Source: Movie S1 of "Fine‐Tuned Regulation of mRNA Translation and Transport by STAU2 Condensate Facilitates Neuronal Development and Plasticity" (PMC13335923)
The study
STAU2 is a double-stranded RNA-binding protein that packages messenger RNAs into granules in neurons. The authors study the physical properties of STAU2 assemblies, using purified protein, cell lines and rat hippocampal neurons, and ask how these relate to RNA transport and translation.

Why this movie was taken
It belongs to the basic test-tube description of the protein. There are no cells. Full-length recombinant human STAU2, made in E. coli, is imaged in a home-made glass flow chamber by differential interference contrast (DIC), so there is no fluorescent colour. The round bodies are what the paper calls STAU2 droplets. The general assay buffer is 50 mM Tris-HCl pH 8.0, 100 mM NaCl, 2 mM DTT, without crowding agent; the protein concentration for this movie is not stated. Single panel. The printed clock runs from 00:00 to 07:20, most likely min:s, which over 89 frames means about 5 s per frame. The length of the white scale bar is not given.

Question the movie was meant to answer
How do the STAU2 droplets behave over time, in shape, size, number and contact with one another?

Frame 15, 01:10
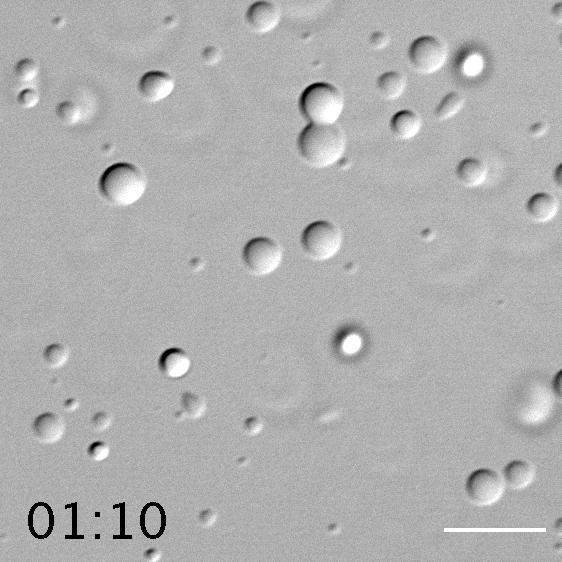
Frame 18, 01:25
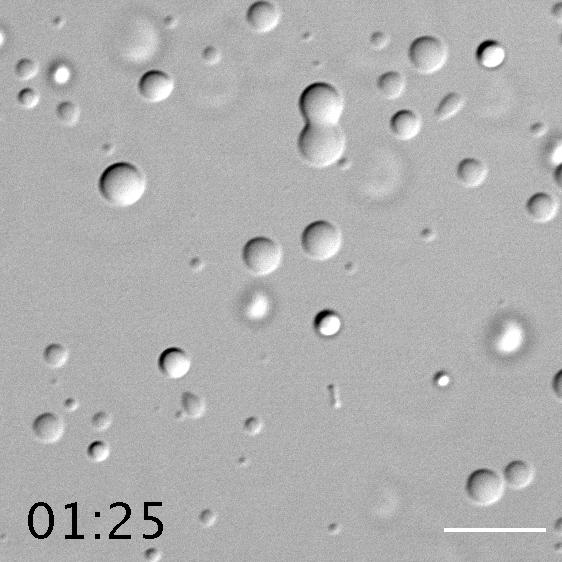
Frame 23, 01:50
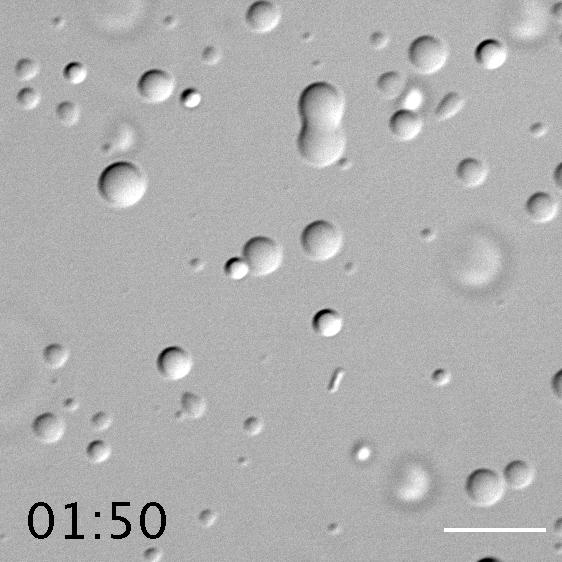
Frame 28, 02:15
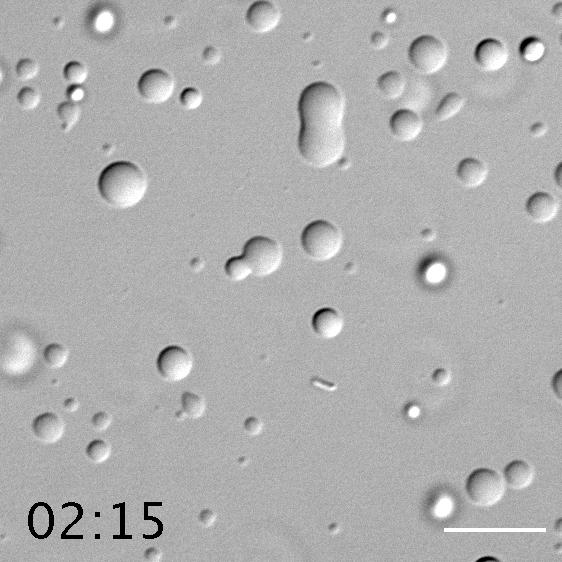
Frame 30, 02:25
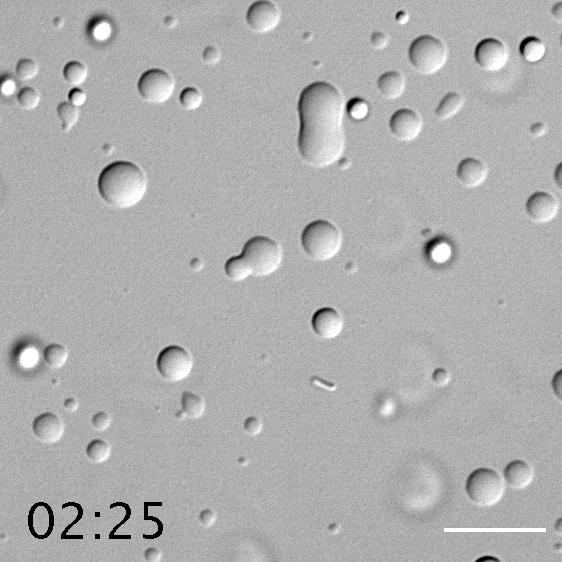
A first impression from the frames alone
Contact edge advances into concave necks but hardly ever retreats, so fused bodies drift toward their own convex outline instead of a circle. In the frames, waists and notches fill for minutes (large pair 01:10 to 03:20, side lobe 04:10 to 07:20, pear 02:15 to 03:55), while outer ends and lobe tips stay almost in place. A free liquid would pull the ends in as the neck fills. Inference: the edge on the glass has strong hysteresis, moving outward but not inward, perhaps because STAU2 in contact with glass binds nearly irreversibly. The final shape would then record where the droplets landed, and failure to round could not be read as gelation of the bulk.

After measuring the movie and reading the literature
Fused STAU2 droplets stay stretched on glass
In one movie of protein droplets resting on glass, the dents in four of four merged bodies fill in within minutes, while four of seven outer ends stay within a pixel and three creep back two to three pixels, so the merged shapes stay uneven; whether the glass holds the edge is untested.

The decisive tests, fusion away from glass or on a passivated surface and a direct view of the contact line, are in none of the three movies, and the one model test I ran went against the first reader's main argument.

What is seen is this. Protein droplets that sink onto glass flatten and widen; six of six isolated droplets did so. When droplets touch, the concave waist fills over minutes. After drift correction, this happened in four of four merged bodies: the large pair's left waist moves out 13 px, and the notch beside its side lobe 8 px. Of seven outer ends tracked, four moved a pixel or less and three, all pointed tips, came back 2.0 to 2.7 px. So the edge does retreat, and 'hardly ever' is too strong.

Nor are static ends telling in themselves. In a two-dimensional model whose edge moves equally easily both ways, the ends retreat only 1-2 px by the time the waist is nearly full, and not at all if the footprint spreads by 10-15%. The pear, clocked by its own neck, lags the free model by only 1-2 px.

What still favours a sticky edge is thinner: in the one body where it could be compared, a steep edge advances while a shallow one facing the same way stays put. Yet two tips with a similar slope signal do retreat, and isolated droplets grow shallower while advancing. I put edge friction or hysteresis at about 50%, plain viscous relaxation with spreading at 35%, and ageing of the bulk at 15%. DIC shows slope, not angle; binding to glass is inference.

The two dissolution movies contain no fusion and are mixed. Three of three clean droplets in salt do not shrink before breaking up, apart from an early 3% dip in one; in hexanediol two shrink by 4-8%, one grows, and an oval body becomes rounder. Nothing there shows a permanent hold.

The source paper uses the movie only as evidence of liquid-like fusion. Its Figure 3D could not be opened; the supplement pages viewed and its text do not show the fusion. That droplets stick to slides and that pinning biases fusion of sessile droplets is already in print (PMC10586374; see also PMC11145189). What remains is a probable STAU2 case of a known caution: fusion on glass is a poor measure of how liquid a protein is.

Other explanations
RIVAL A, slow viscous relaxation with wetting and no hysteresis, about 35%. For: the a check null reproduces static ends during neck filling; 6 of 6 isolated droplets widen. Against: late slowing of the pear (frame 86 resembles null step about 90, expected about 160); shallow lobe tip that does not recoil. The null is two-dimensional and ignores height.
RIVAL B, bulk gelation or viscosity rising with age, about 15%; may coexist with pinning. For: late slowing. Against: the big body's notch still moves about 8 px in frames 46-86. The paper's gelation is with RNA, not stated to be present here.
RIVAL C, optical artefact. DIC contrast vanishes along one diagonal and fading contrast shrinks a thresholded outline; this could give up to about 1 px of apparent retreat, not the 8-13 px advances. The half-peak criterion gives the same sign. Drift excluded.
INDIRECT TEST, dissolution movies (views 22, 23), MIXED. Under 1 M salt (S2), 3 of 3 cleanly segmented droplets are larger at frame 11 than at frame 1 (3322 -> 3717, 2626 -> 3168, 1980 -> 2204 px2) while hollowing; this fits a held footprint, but also swelling or late edge halo, and one of them first shrinks 3% (1980 -> 1923 by frame 7). Under hexanediol (S3), two droplets SHRINK before breaking (1214 -> 1113 px2, -8%, by frame 7; 1042 -> 996, -4%, by frame 11; the first is back at 1224 by frame 11), one grows (2484 -> 2570 by frame 10), and an oval body becomes rounder, axes 51.7 x 42.5 -> 49.9 x 45.5 px. Ends can therefore retreat when the material is softened, which counts against an irreversible bond unless hexanediol weakens it.

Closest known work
NEAREST, opened: PMC10586374, surface passivation for macromolecular condensates. Same: condensates adhere to microscope slides; droplet pinning biases surface tension taken from fusion of two sessile droplets; contact-angle hysteresis and receding-edge pinning explained; BSA droplets wet and are immobilised on PEG-silane but fuse freely on hydrogel. What is left as new: only that STAU2 on glass appears to be another case, with a count of which outline parts move in one movie.
PMC11145189 (opened): condensate spreading on and adhesion to glass, prevented by PF127. Differs: no asymmetric outline in the passages read.
PMC11480758 (opened): ELF3 condensates on glass fuse, gradually wet, and rewet dry spots by advancing edge motion. Differs: edge speed used to measure viscosity; no pinned ends in the passages read.
PMC8514506 (abstract opening only): shear relaxation governs fusion; a bulk alternative.
PMC11788481 (abstract opening only): kinetic arrest of coalescence in simulation; a bulk alternative.

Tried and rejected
First drift and kymograph attempts: a code error, then wrong coordinates; corrected in checks. Mask hull fraction and perimeter: rejected for big and upper-left bodies because masks absorb neighbours; the pear's aspect ratio 1.65 -> 1.46 (frames 24-87) is usable and shows some rounding. Radial survey: fails along the no-contrast diagonal, also in controls C, D and A; only medians and clean bodies used. Null for the upper-left body rejected: mask cut by the box and joined to a neighbour. Null for the big body was run only before the side lobe merged, where it does not discriminate; no null for the lobe and none in three dimensions. Dissolution droplets b, c, f, p, t not used: b, c, t show merged outlines; f and p were set aside as less clean (f 1231 -> 1237 px2 over frames 1-11; p 2059 -> 2048 over frames 1-10; neither grows).

